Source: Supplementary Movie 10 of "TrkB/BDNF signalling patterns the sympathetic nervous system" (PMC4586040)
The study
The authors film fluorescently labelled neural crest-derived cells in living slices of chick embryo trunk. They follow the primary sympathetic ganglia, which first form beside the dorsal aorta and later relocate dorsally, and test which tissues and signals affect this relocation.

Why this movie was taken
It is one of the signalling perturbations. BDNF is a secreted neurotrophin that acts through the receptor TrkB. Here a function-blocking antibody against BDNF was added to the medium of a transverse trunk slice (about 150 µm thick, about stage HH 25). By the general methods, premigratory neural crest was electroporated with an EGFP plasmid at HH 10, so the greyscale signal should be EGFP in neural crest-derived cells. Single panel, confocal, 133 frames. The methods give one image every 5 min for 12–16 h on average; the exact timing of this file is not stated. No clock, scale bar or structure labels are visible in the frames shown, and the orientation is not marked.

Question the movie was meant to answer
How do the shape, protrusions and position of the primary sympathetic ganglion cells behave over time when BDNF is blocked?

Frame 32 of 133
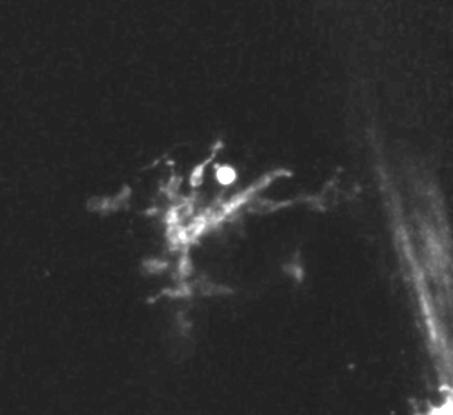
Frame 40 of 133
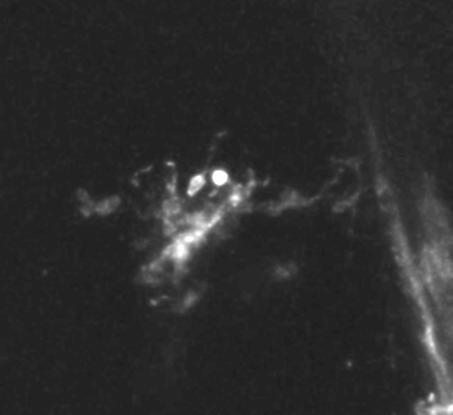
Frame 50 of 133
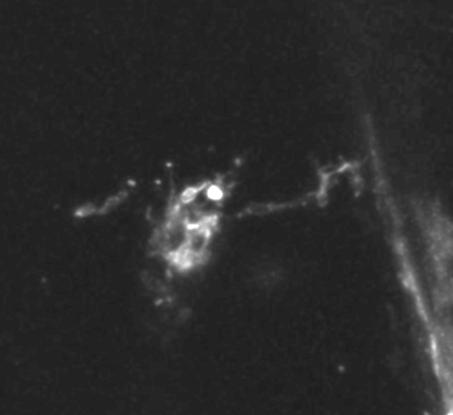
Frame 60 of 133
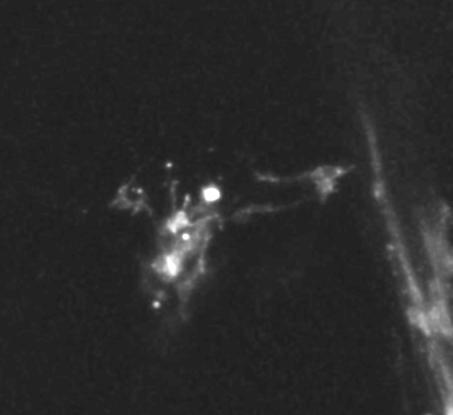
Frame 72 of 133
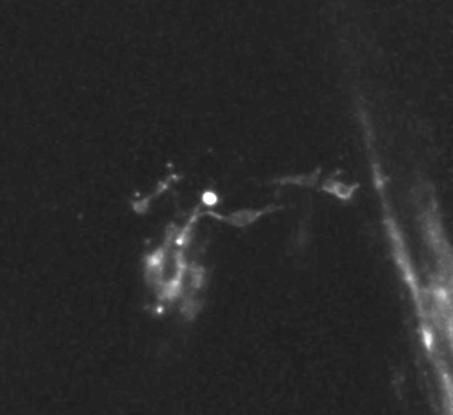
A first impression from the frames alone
A bead-tipped filament stays anchored while the core recedes, and the outlying cell later returns along it. Seen in frames: as processes break into beads at about 27-46, one bead at the tip of a thin filament stays almost fixed in the field from about frame 40 to 72, while the core below shifts tailward and the filament stays straight. At frame 72 the outlying cell makes a bar reaching this bead; by 80-83 it sits there and a strand runs coreward along nearly the same path. Established knowledge: migrating cells leave retraction fibres attached to matrix, and other cells can follow such tracks. Inference: abandoned filaments may act as rails that guide cells back to the ganglion, a contact cue independent of BDNF. Chance overlap in projection is possible.

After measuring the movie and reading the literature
A fixed, bead-tipped thread meets a wandering cell
In one film, a thin thread with a bright bead at its end stays put while the nerve-cell cluster draws away, and one stray cell later overlaps the thread in the image and then moves off elsewhere; it does not follow the thread back to the cluster.

The tests that would show guidance (depth, a membrane marker, cutting the filament, many cells, a control slice) cannot be run on this file. The one direct test that could be run, whether the cell returns, came out against it: 0 of 1.

The thread itself is real. Its tip bead keeps its place to within 1 px SD over frames 40-72 while the thresholded core centre moves about 58 px tailwards, with little band drift. A thin, nearly straight ridge joins it to the core and fades from about frame 70. Fixity alone does not show anchoring: small specks without filaments are as still, and of three beads left by the earlier arc only this one stays put.

The arc is the part the first reader missed. At frame 24 it runs from the outlying cell to the bead, 16-18 grey levels above background against about 0 in a parallel control; by frames 38-46 it has broken into beads. Cell and cluster were thus already linked, at least in projection.

The later meeting is seen in projection. The cell mask reaches the filament at frame 70, holds at x 172-186 to frame 87, and the cell bends there with a stub to the bead. Two measurements weaken this. Part of the jump at frame 70 may be the filament's mask merging with the cell's, and the same cell's front halts similarly at x 119-123 (frames 40-49) and mostly 139-152 (frames 55-68), where no filament was identified. At frame 89 a spur at the bead's place is joined to the cell; uptake is inferred.

The cell then crosses the line and leaves. Its distance from the core centre goes from 68 px at frame 70 to 103 at 84 and 167 at 115, with smaller approaches before frame 70, at frames 84-93 and after 125; core and cell movement both contribute. The strand of frames 83-88 lies on the old line and its owner is unknown.

No matching event was seen in five other movies, viewed as sampled sheets. In Movie 8 one bright body lies on a long process, not tested further. The paper reports stalled migration and retracted protrusions under BDNF block, and cells rejoining the cluster in normal slices.

Beaded retraction fibres and uptake by neighbours are known in chick neural crest culture (PMC9270958); following of anchored tracks is known in cancer cells (PMC10431708). What remains is one sighting, in one slice, of a bridge remnant overlapped by the cell once joined to it. Slice decline and chance overlap remain open.

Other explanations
Not exclusive of each other.
(1) Rail guiding return (first reader): 0 of 1; the cell crosses and leaves. Small approaches at frames 60-70, 84-93 and 125-132 are not along the filament. About 0.05.
(2) Chance overlap in projection: the cell had to cross x 170 to go right, and similar halts occur elsewhere. The bend at the filament argues against. About 0.45.
(3) Degeneration debris: the largest bright area falls from about 6,000 to under 600 px, with round bright bodies and fixed specks. The continuous thin fibre fits less well. About 0.35.
(4) Live filopodium with an adherent tip: cannot be separated from a retraction fibre; the bead does not advance. About 0.2.
(5) Stage or registration artefact: bead, core and sphere move differently. Under 0.03.

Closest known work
Nearest, PMC9270958 (opened): chick cranial neural crest in culture leaves retraction fibres with ball-and-stick migrasomes, and a nearby cell takes one up. Same lineage and look; differs in being cranial, in culture and marker-tested.
PMC10431708 (opened): fibroblasts leave membrane tracks from retraction fibres, anchored by beta5 integrin; cancer cells adhere to, follow and engulf them; pearling noted. The rail idea, tested in other cells.
PMC4586040 (opened): wandering ganglion cells rejoin the cluster.
PMC8257581 (abstract only): cells guided by their own earlier path. PMC11473597 and PMC9786993 (abstracts only): migrasomes at tips or junctions of retraction fibres.
Left as new: one sighting of such a remnant in a trunk slice at the sympathetic ganglion, met in projection by the cell once joined to it.

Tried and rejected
Tests needed and not possible here: z-position of cell and filament, membrane marker, cutting the filament, enrichment of paths over many cells, a matched control slice. Tests that came out against: distance to the core during and after contact (against return); halts of the same cell elsewhere (against a filament-specific pause); fixity of the other arc beads and of free specks (against fixity as proof of anchoring). Stage drift rejected. Checks failed on array shape and were rerun as a check. The bead-B track jumps onto cell features around frames 69-78, so its late part was not used. The cell mask failed in frames 62-64, 66-67, 85-87, 90-92 and several after 96. The spot detector finds bead A as positive control, but its counts in Movies 7 and 8 include debris and possibly drawn labels.

